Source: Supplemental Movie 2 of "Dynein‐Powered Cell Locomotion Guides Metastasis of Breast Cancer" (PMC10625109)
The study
The authors place human breast cancer cells on flat gels printed with crisscrossed collagen lines that imitate aligned collagen fibres near tumours, and test what myosin and microtubule motors contribute to cell shape, adhesion and migration, using drugs against these motors.

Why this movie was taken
It is the control condition. MDA-MB-231 cells, a metastatic human breast cancer line, receive only the drug solvent (DMSO). The gel is the rigid one (G′ = 55 kPa). Single field, transmitted light in grey; the cells carry no stated fluorescent label. Green is the printed collagen type-1 grid (1 µm wide lines, 15 µm pitch, crossing at 22°). It is drawn only in the lower-left quadrant, but the caption says this is a partial depiction of the grid. The long axis of the rhombi runs vertically in the frame. A black box in that quadrant covers part of the image and holds the clock (hours:minutes, 00:00 to 14:01) and a 100 µm scale bar. There are 106 frames, about 8 min apart if evenly spaced.

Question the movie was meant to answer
What shapes do solvent-treated cells take on the grid, and how, if at all, do they move over these hours?

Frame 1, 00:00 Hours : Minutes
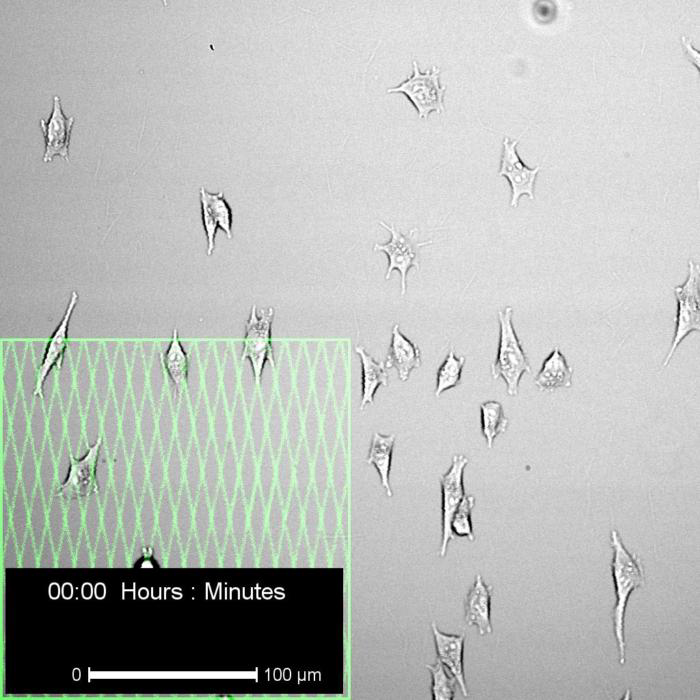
MDA-MB-231 cells are held on a rigid gel by collagen lines only 1 µm wide, so their integrins probably find ligand along the lines and little in the gaps. Adhesions gather actin filaments there, and myosin II pulls on them. In other micropatterned cells, an edge spanning a non-adhesive gap bows inward between its anchors under this tension. Microtubules and their motors, dynein and kinesins, help extend and steady long processes and can counter actomyosin contraction. The study alters these motors with drugs; these solvent-treated cells, with their motors uninhibited, set the baseline.

The cells are already attached and spread. Most are spindles, kites or irregular polygons about 30–50 µm long, with concave edges between pointed corners, as expected if they hang from discrete anchors. Where the grid is drawn, several tips lie on or near lines. Most bodies point along the rhombi's long axis, so the narrow crossing angle probably already biases their shape. Alignment is incomplete: a few cells in the upper field are star-shaped, with processes in several directions, and one slender cell trails a long, thin process, perhaps a tail yet to retract. A rounded, highly refractile cell by the clock box may be dividing or poorly attached. Most cells are separate, but a few touch. One frame cannot show which tips lead, or whether this alignment becomes directed migration.

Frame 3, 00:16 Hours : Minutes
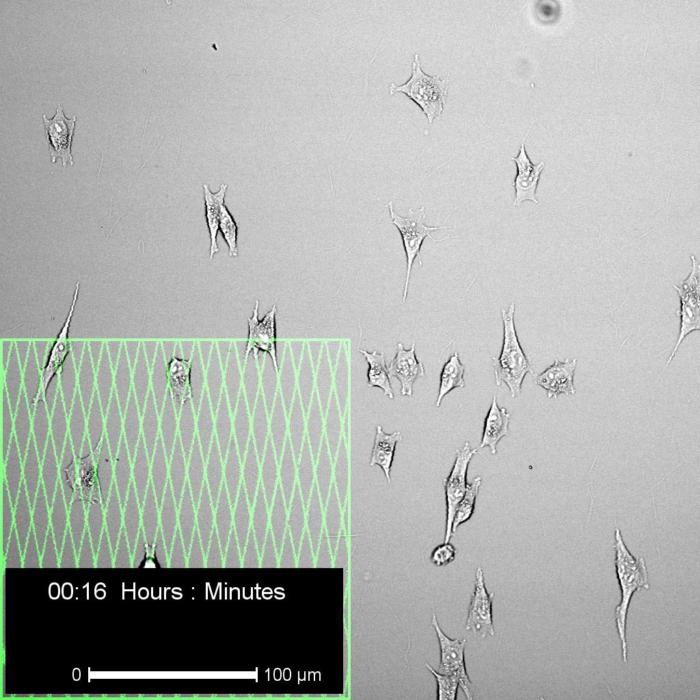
The cells are already rebuilding their anchors, extending some processes and withdrawing others within 8–16 minutes, probably as adhesions form and release against myosin-driven tension. The star-shaped cell loses several side arms and becomes Y-shaped with a long, thin tail, so its geometry tightens toward the rhombi's long axis. On the drawn grid, one spindle withdraws its upper point by about 15 µm, mostly in the first 8 minutes, and its body shifts a few micrometres down. Another cell near the grid's edge does the reverse, shortening its lower tail and advancing up. The axis is shared, but the direction along it is not. Many other bodies barely move, including the cell with the longest tail, which still holds it.

In the pair below centre, the small refractile cell flattens beside its neighbour; they may be recent daughters, but no division was seen. A round cell newly in view covers roughly 55 µm in 8 minutes, far too fast for crawling, so it is probably unattached and carried by fluid.

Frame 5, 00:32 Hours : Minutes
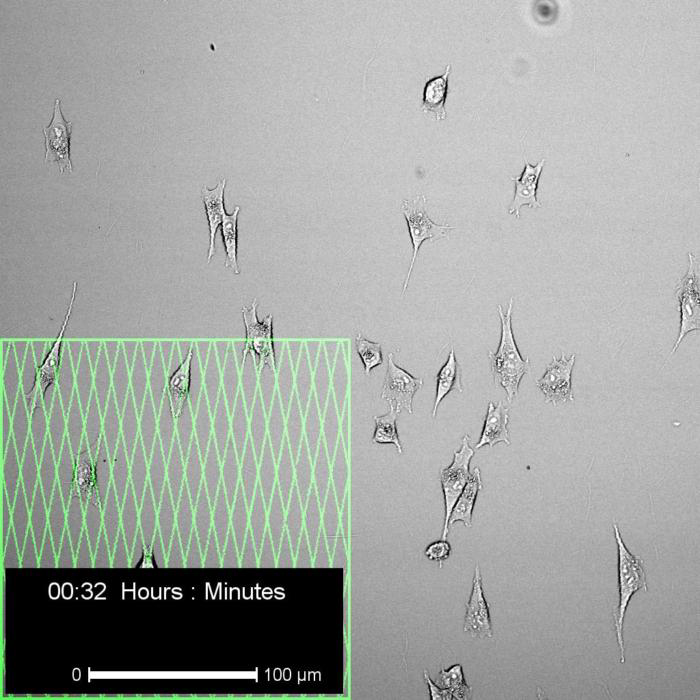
The cells now advance and retract on different time scales: fronts and bodies creep forward steadily, whereas some anchored processes give way abruptly. At the grid's upper edge, the long-tailed cell widens its lower end and moves its body about 9 µm that way, evenly over 16 minutes. Its tail tip holds and the tail lengthens, so the rear adhesion is probably outlasting the pull. At the field's lower edge, a cell keeps its long upper process for 8 minutes, then loses nearly 30 µm of it in the next 8, as expected if adhesions fail and myosin-driven recoil follows.

Directions still differ: the Y-shaped cell and a compact cell near the centre move up. On the grid, a blunt cell stretches from about 29 to 41 µm into a spindle. The uppermost star-shaped cell withdraws its side arm, then rounds, through contraction or possibly before division.

The round cell now stays at the tail of the pair, so it has probably stuck.

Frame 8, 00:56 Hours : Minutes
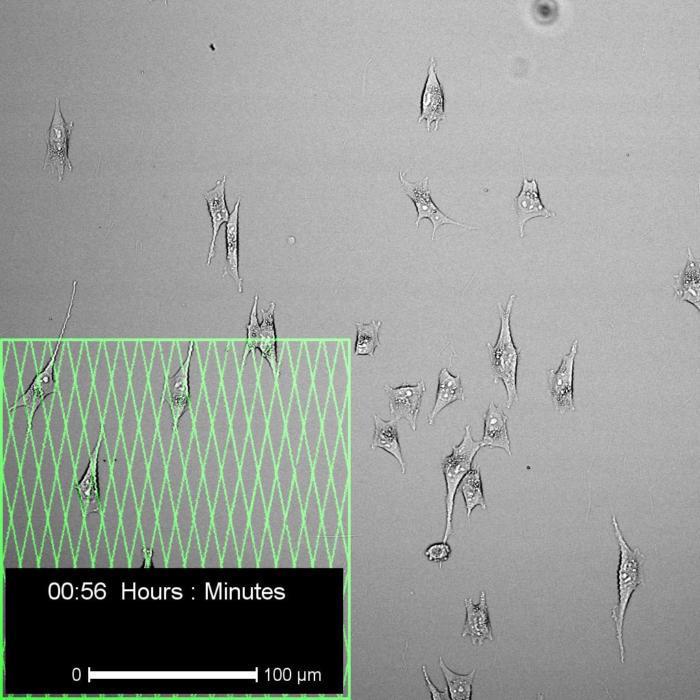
The cells keep cycling between anchored extension and sudden release, and losing an anchor can redirect a cell. The Y-shaped cell loses its roughly 30 µm tail within 8 minutes, probably as rear adhesions fail under myosin tension. It then sends out a long side arm and ends stretched obliquely, so its earlier tightening toward the rhombi's axis was temporary. Below the pair, another cell drops its upper process between 00:40 and 00:48 and becomes a compact box with pointed corners.

Elsewhere alignment increases. On the grid, a broad cell narrows into a kite with one process along a line, and the elongating spindle reaches about 50 µm by extending both ends, more growth than migration. The long-tailed cell creeps another 10 µm or so away from its fixed tail tip while its front branches across several lines, perhaps testing alternative tracks.

The uppermost cell respreads as a single spindle within 8 minutes, so its rounding was probably contraction, not division.

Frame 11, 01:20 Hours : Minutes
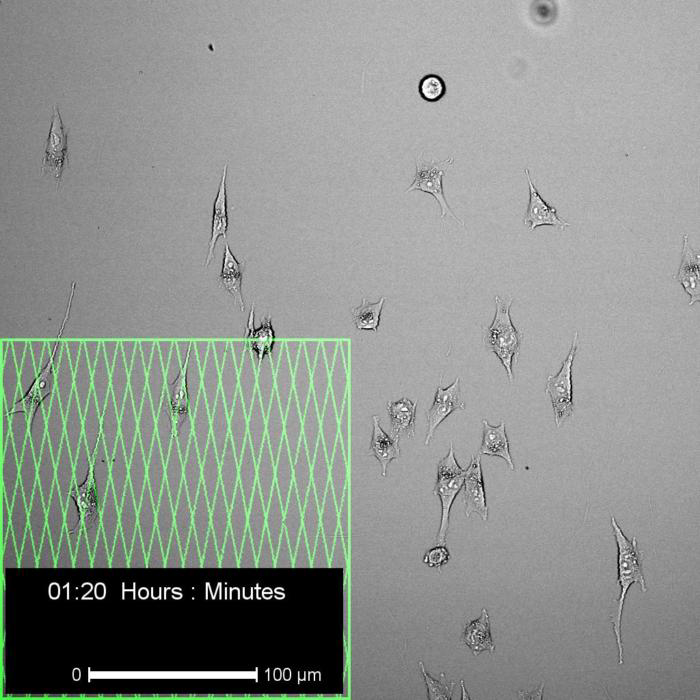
The uppermost cell gives up its spread shape over 24 minutes, probably entering mitosis: it narrows, draws in its processes, then becomes a refractile sphere about 15 µm across. In other adherent cells, mitotic rounding combines adhesion disassembly with cortical myosin tension. Detachment or death could look similar, so daughters would settle it. At the grid's upper edge, a cell with two long prongs also contracts into a dense body but keeps short spikes, which still tether it to the collagen.

Elsewhere, shape changes become displacement. Of two cells lying side by side, one slides down about 20 µm past the other, leaving them end to end on the rhombi's axis. The box-shaped cell beside the grid climbs about 14 µm while staying compact, so migration does not require a spindle. The Y-shaped cell replaces its oblique arms with a broad upper front and a trailing tail. A central spindle holds its lower tip until 01:12, then loses about 14 µm of it, again suggesting abrupt rear release.

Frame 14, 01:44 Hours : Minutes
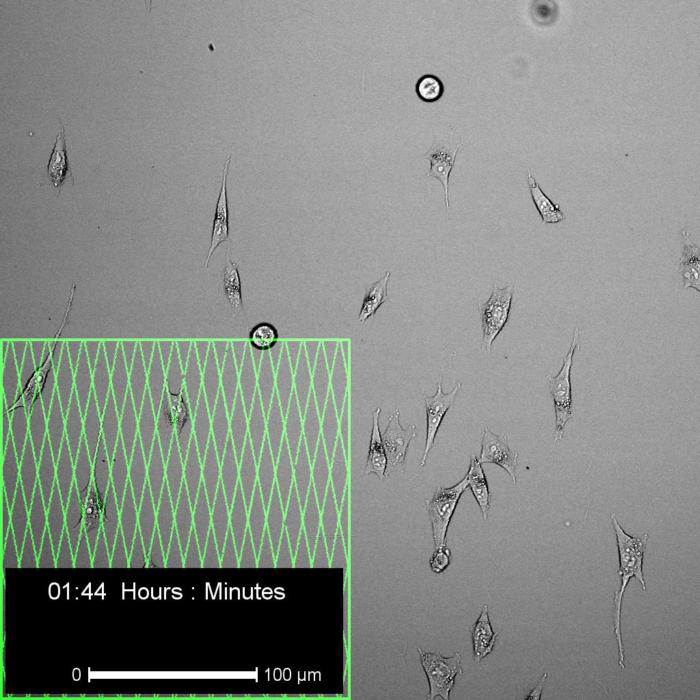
Rounding now takes two courses, so a rounded cell need not be dividing. At the grid's upper edge, the contracted cell withdraws its last spikes by 01:36 and stays a refractile sphere about 15 µm across; the uppermost sphere also persists. Both fit mitotic rounding, in which adhesions disassemble and the cortex stiffens, but neither has produced daughters. By contrast, the cell beside a spindle in the central group rounds by 01:28 and respreads as a triangle 8 minutes later. In other cells, partial loss of adhesion is enough to trigger actomyosin-driven rounding outside mitosis (PMC10165398), which probably explains this brief episode.

Spread cells keep switching shape. The compact box becomes an oblique spindle about 30 µm long while climbing roughly 11 µm, and the Y-shaped cell advances a similar distance upward with its tail drawn along behind. On the grid, a kite withdraws its upper process by about 13 µm after 01:36, leaving a concave edge strung between two neighbouring collagen lines. In the lower central group, one cell redirects its upper process toward a neighbour, so cell contacts may also serve as anchors.

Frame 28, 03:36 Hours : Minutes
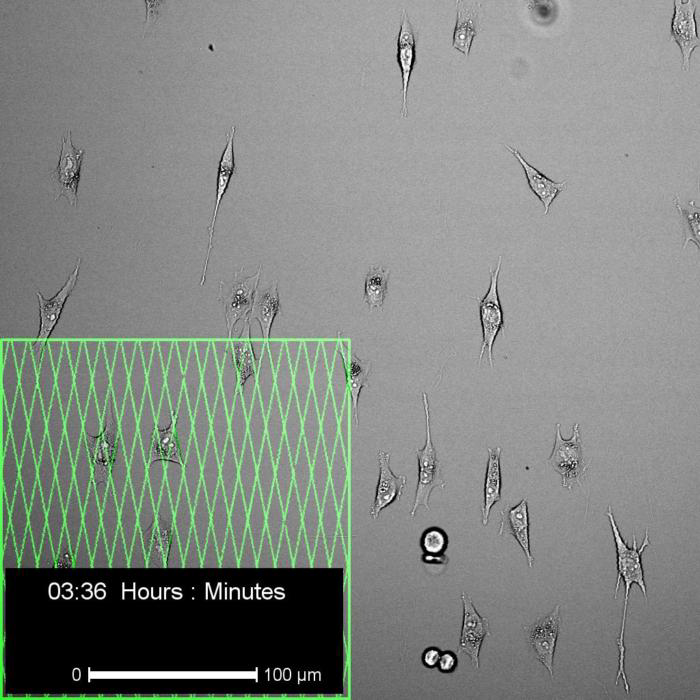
The rounded cells now prove to be mitotic: both become doublets, the uppermost by 01:52 and the one at the grid's upper edge by 02:08, each about half an hour after becoming spherical. The grid-edge daughters stay round until about 02:24, then flatten and elongate along the rhombi by 02:40, so new adhesions probably form quickly on the lines once respreading begins. The uppermost pair behaves differently: its cleft fades by 02:16, leaving one oval body that respreads as a single spindle by 03:20. Failed cytokinesis is the likelier reading, but closely overlapping daughters are possible. A cell at the field's lower edge rounds by 02:48 and is a doublet by 03:36. The lower member of the pair loses its bridge to its neighbour, then rounds by 02:32, but has not divided.

Nondividing cells travel along the axis. The former Y-shaped cell climbs about 80 µm, roughly 0.7 µm/min. The long-tailed cell reverses, its body moving about 40 µm toward its tail tip, mostly between 02:00 and 02:40. The tail anchor apparently outlasted the front, turning a rear into a new lead.

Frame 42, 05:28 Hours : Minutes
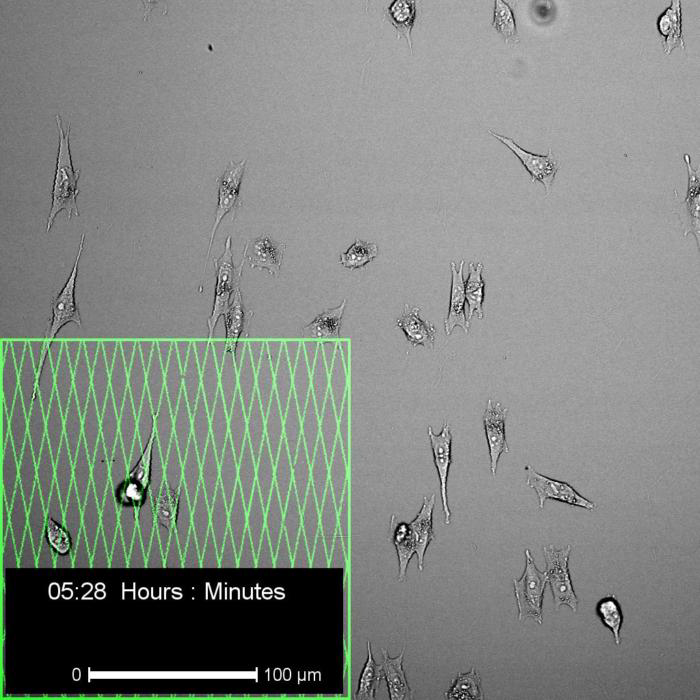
Mitosis dominates this interval, and most daughters readopt the grid's axis as they respread. The central spindle rounds by 03:52, keeping one thin process, and is a doublet by 04:32. Although the doublet turns, its daughters flatten into parallel, fork-ended spindles by 05:28; local collagen anchors probably set this shape more than the division axis does. The lower-edge daughters also settle side by side, after drifting about 35 µm as a loosely held doublet. Doublets also form from the pair's rounded member (03:44), a cell at the upper right (04:48) and the branched, tailed cell (04:56), whose daughters draw together into what looks like one tapered body by 05:28. A cell on the grid rounds by 04:16 without clearly dividing.

Migration continues between divisions. A cell in the lower central group contracts, blebs, then climbs about 90 µm at roughly 0.8 µm/min while staying compact, so speed again does not require a long spindle. Its neighbour exchanges a long upper process for a long lower tail with little body displacement. Two nondividing cells converge side by side, while another lies obliquely across the axis, so guidance remains incomplete.

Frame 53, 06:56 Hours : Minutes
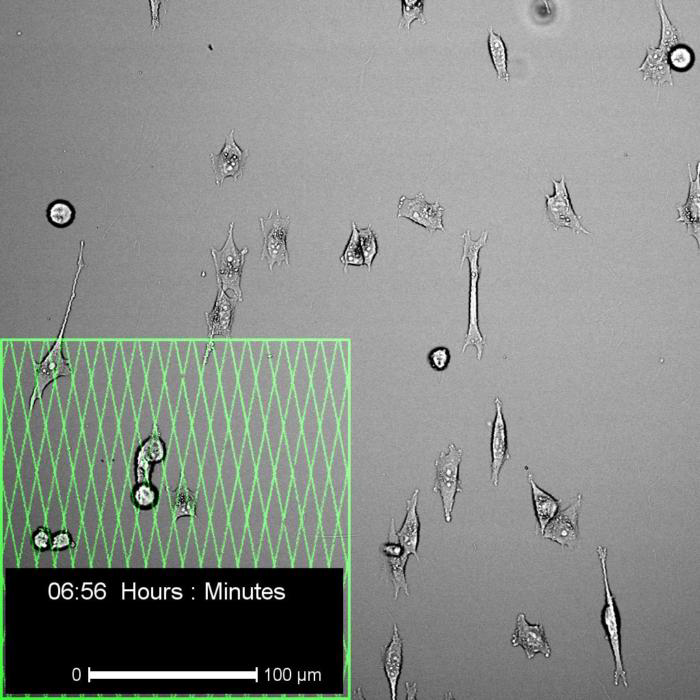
Cells that have lain side by side now use the shared axis differently, so the grid offers an axis but no fixed direction. The two nondividing cells that converged at the lower right slide end to end from about 05:52 and part, one ending about 30 µm up and the other about 30 µm down. Of the lower-edge sisters, one leaves the field downward while the other stays and lengthens. Of the central fork-ended pair, one stretches from about 33 to 76 µm between anchored ends. Its sister also lengthens, then collapses into a refractile sphere after 06:40; only about two hours past division, this is more likely adhesion loss or contraction than mitosis.

Near the grid's upper edge, a cell reaches a neighbour with its upper process by 06:24, then brings its body about 45 µm up, so contact may guide movement. The long-tailed cell moves about 35 µm down while its upper tip holds. A compact cell climbs nearly 70 µm at about 0.8 µm/min.

On the grid, the cell round since 04:16 is cleaved by 05:36, and its daughters flatten against a neighbour by about 06:24. A second, spherical since 05:36, is a doublet by 06:48, and a third rounds in the first one's cluster by 06:40. The long upper-left spindle rounds by 06:40, undivided. The obliquely lying cell rounds, then respreads within 16 minutes.

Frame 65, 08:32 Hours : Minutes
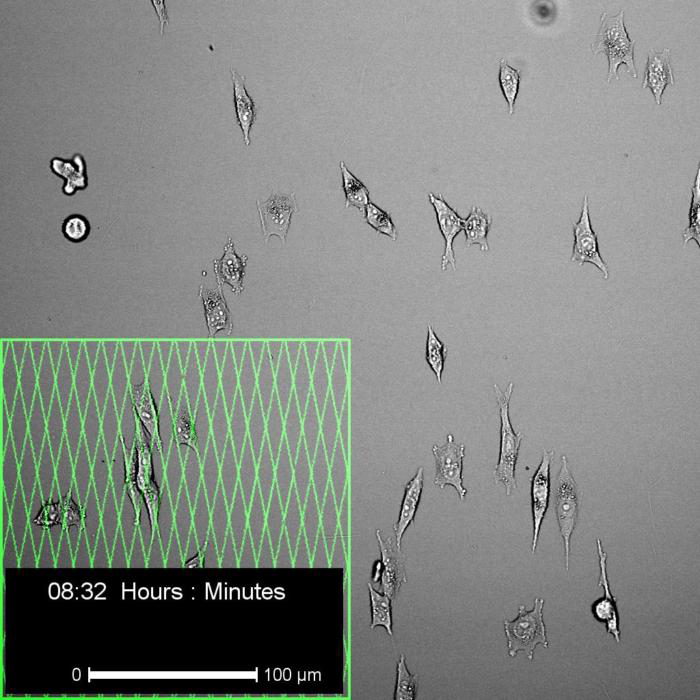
Release of long tethers now moves cells abruptly, and re-anchoring decides the shape that follows. The sister stretched to about 76 µm thins to a thread by 07:20, loses its lower anchor by 07:36 and draws up against a neighbour, as expected if contractile tension outlasts adhesion. Its refractile sister respreads as an aligned spindle without dividing, supporting contraction or adhesion loss. The long-tailed cell also vacates its lower site by 08:00, and a compact, tailed cell near its former upper tip is probably its recoiled body. Two poorly anchored cells then shift there; one becomes lobed, the other stays round, so their identities are uncertain.

Two more cells divide: a sphere resting on spread cells at the upper right and the sphere in the grid chain are both doublets by 07:04. No round cell remains at the upper right by 08:00, and the grid cluster resolves into at least three aligned spindles. The neighbouring doublet's daughters flatten but stay short, side by side. Another grid cell climbs about 40 µm, mostly after 08:00. The lower-right spindle, which formed from a doublet, loses its lower foot by 08:24 and shows a round body beside a strap-like one, so it is more likely two stacked daughters than one cell entering mitosis.

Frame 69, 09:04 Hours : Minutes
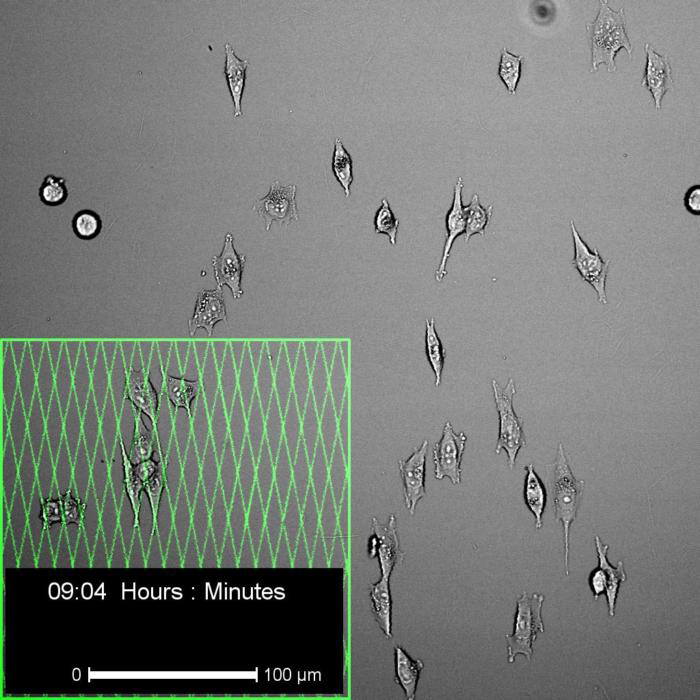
The cells now turn rear release into steps forward, each short collapse followed by respreading nearer the surviving anchors. The upper-left spindle loses its lower tail by 08:48 and ends about 16 µm higher. On the grid, a tailed cell contracts by 08:40, then climbs about 20 µm and respreads as a kite with a concave upper edge between two corners, as expected of myosin tension across a non-adhesive gap. Other cells release tails yet advance little.

Contacts also act as anchors: an oblique, end-to-end pair holds until 08:56, separates within 8 minutes, and both cells swing toward the rhombi's axis, so the junction was probably holding them off it. The lower star-shaped cell narrows into alignment, whereas one above the grid drops its lower legs and broadens.

At the right edge a cell becomes spherical, possibly entering mitosis. At the lower right, the two stacked bodies become distinct by 09:04: one spreads several arms while the other stays round on its flank, so these probable sisters respread unequally.

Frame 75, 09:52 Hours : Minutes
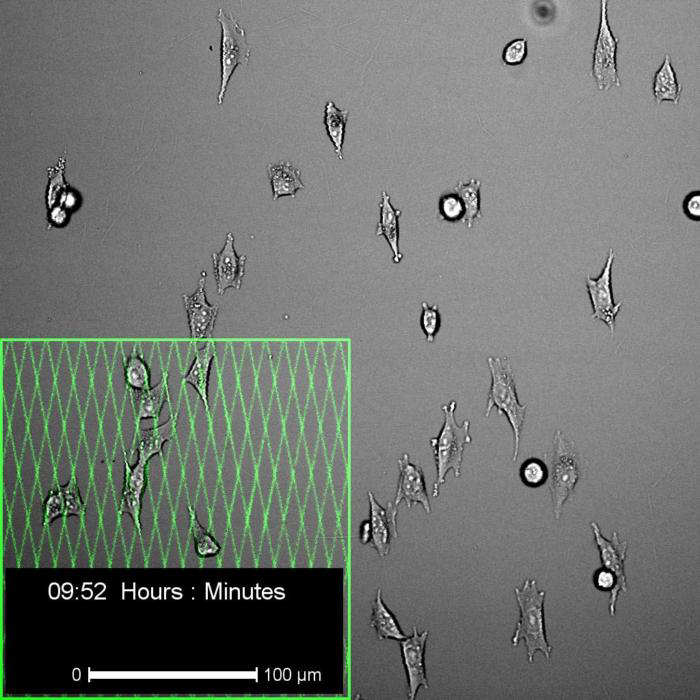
Rounding again has different outcomes. Of the two spheres at the left of the upper field, one elongates by 09:28 and is two small spheres by 09:36, as expected of anaphase and cytokinesis. Its blebbing neighbour instead respreads into a spindle beside these daughters, which have yet to flatten. The central long-tailed cell keeps its tail of roughly 30 µm until 09:20, then becomes a sphere within 8 minutes; a lower central spindle follows by 09:44. Both may be entering mitosis, but neither has divided, nor visibly has the right-edge sphere.

Cells that round only briefly still make progress: one in the upper field contracts and blebs by 09:20, then respreads about 23 µm higher. On the grid, the concave kite narrows by 09:20 and becomes a spindle touching the cell above. A cell emerges from behind the clock box, thin process first, probably using it as a lead anchor. In the lower field, an end-to-end pair stretches its link until 09:28, then parts within 8 minutes, consistent with tension exceeding adhesion.

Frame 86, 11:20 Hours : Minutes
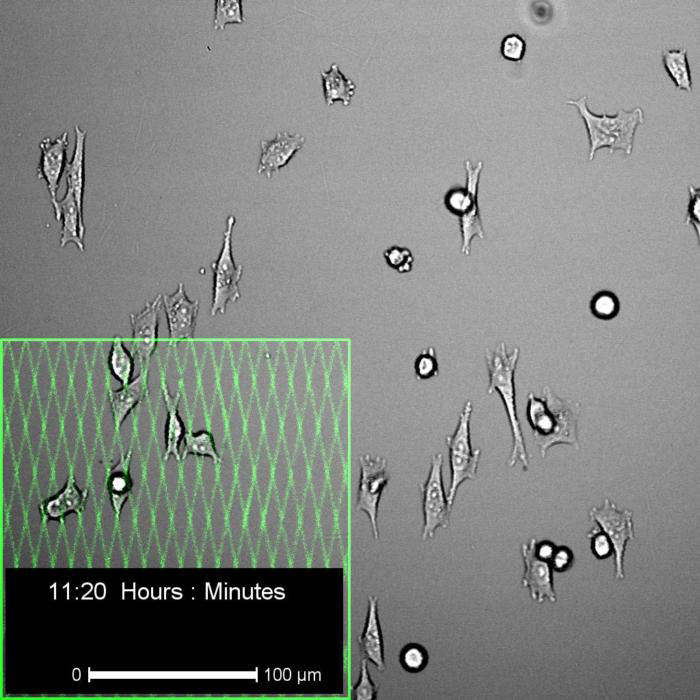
Long-lasting rounding again leads to division, while brief rounding is part of cell-shape cycling. The lower central sphere, round since about 09:44, is a doublet by 10:56, and one daughter has begun to elongate by 11:20. The upper-left daughters flatten by 10:48 into aligned spindles with their neighbour. The right-hand spindle rounds between 10:24 and 10:40 and stays spherical, probably in mitosis, and a lower-edge spindle follows by about 11:20. By contrast, a small central cell rounds, respreads and rounds again, moving about 26 µm down. The upper central sphere grows and resorbs lobes between 10:00 and 10:24, then stays single beside a spindle, so this was more likely blebbing than cleavage. Another doublet appears beside a spread lower cell between frames, so it probably drifted there.

On the grid, one cell climbs about 65 µm (roughly 0.7 µm/min) while the kite descends about 45 µm, and they meet side by side: the lines guide both without setting direction. In the upper right, a cell releases its long tail, moves about 45 µm down and spreads across the axis with concave edges, so guidance remains escapable.

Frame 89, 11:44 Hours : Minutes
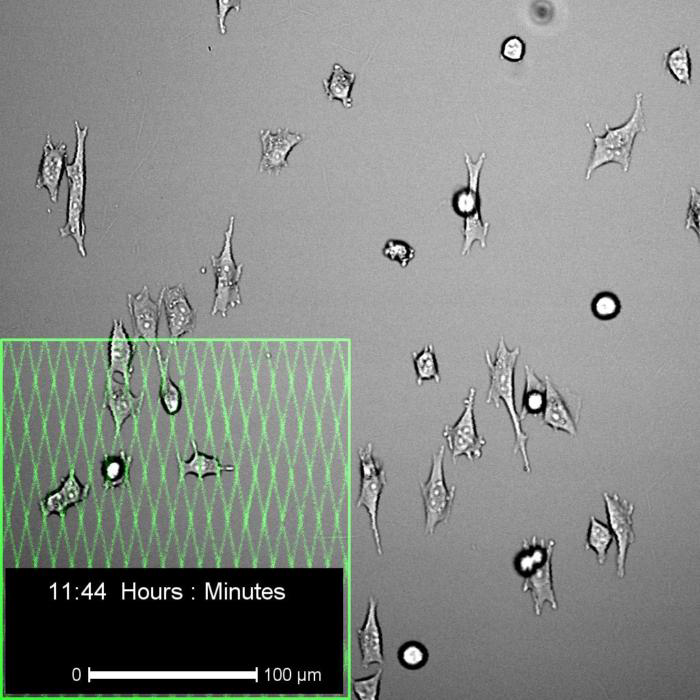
The cells again exchange anchors rather than keep one shape, and a broken contact sends two cells in opposite directions. On the grid, the cells that met side by side thin their link by 11:36 and part by 11:44. One loses its lower anchors and draws about 20 µm up toward its long upper process. The other moves about 13 µm down and stretches across the rhombi. Centrally, the spindle whose tail touches its neighbour loses that tail between 11:28 and 11:36. Blebs appear at the freed end, probably pressure-driven as myosin tension discharges.

Some round cells re-anchor: the right-edge sphere respreads without visible division, though the field's edge cuts it off, and the refractile upper grid cell becomes an aligned spindle. Of the lower central doublet, one daughter has probably flattened while the other stays spherical, so sisters need not spread together. The right-hand sphere has now stayed round for just over an hour. Several cells here took 70–80 minutes from rounding to cleavage, so mitosis remains the likely reading. The broad upper-right cell swaps an arm and turns partly back toward the axis.

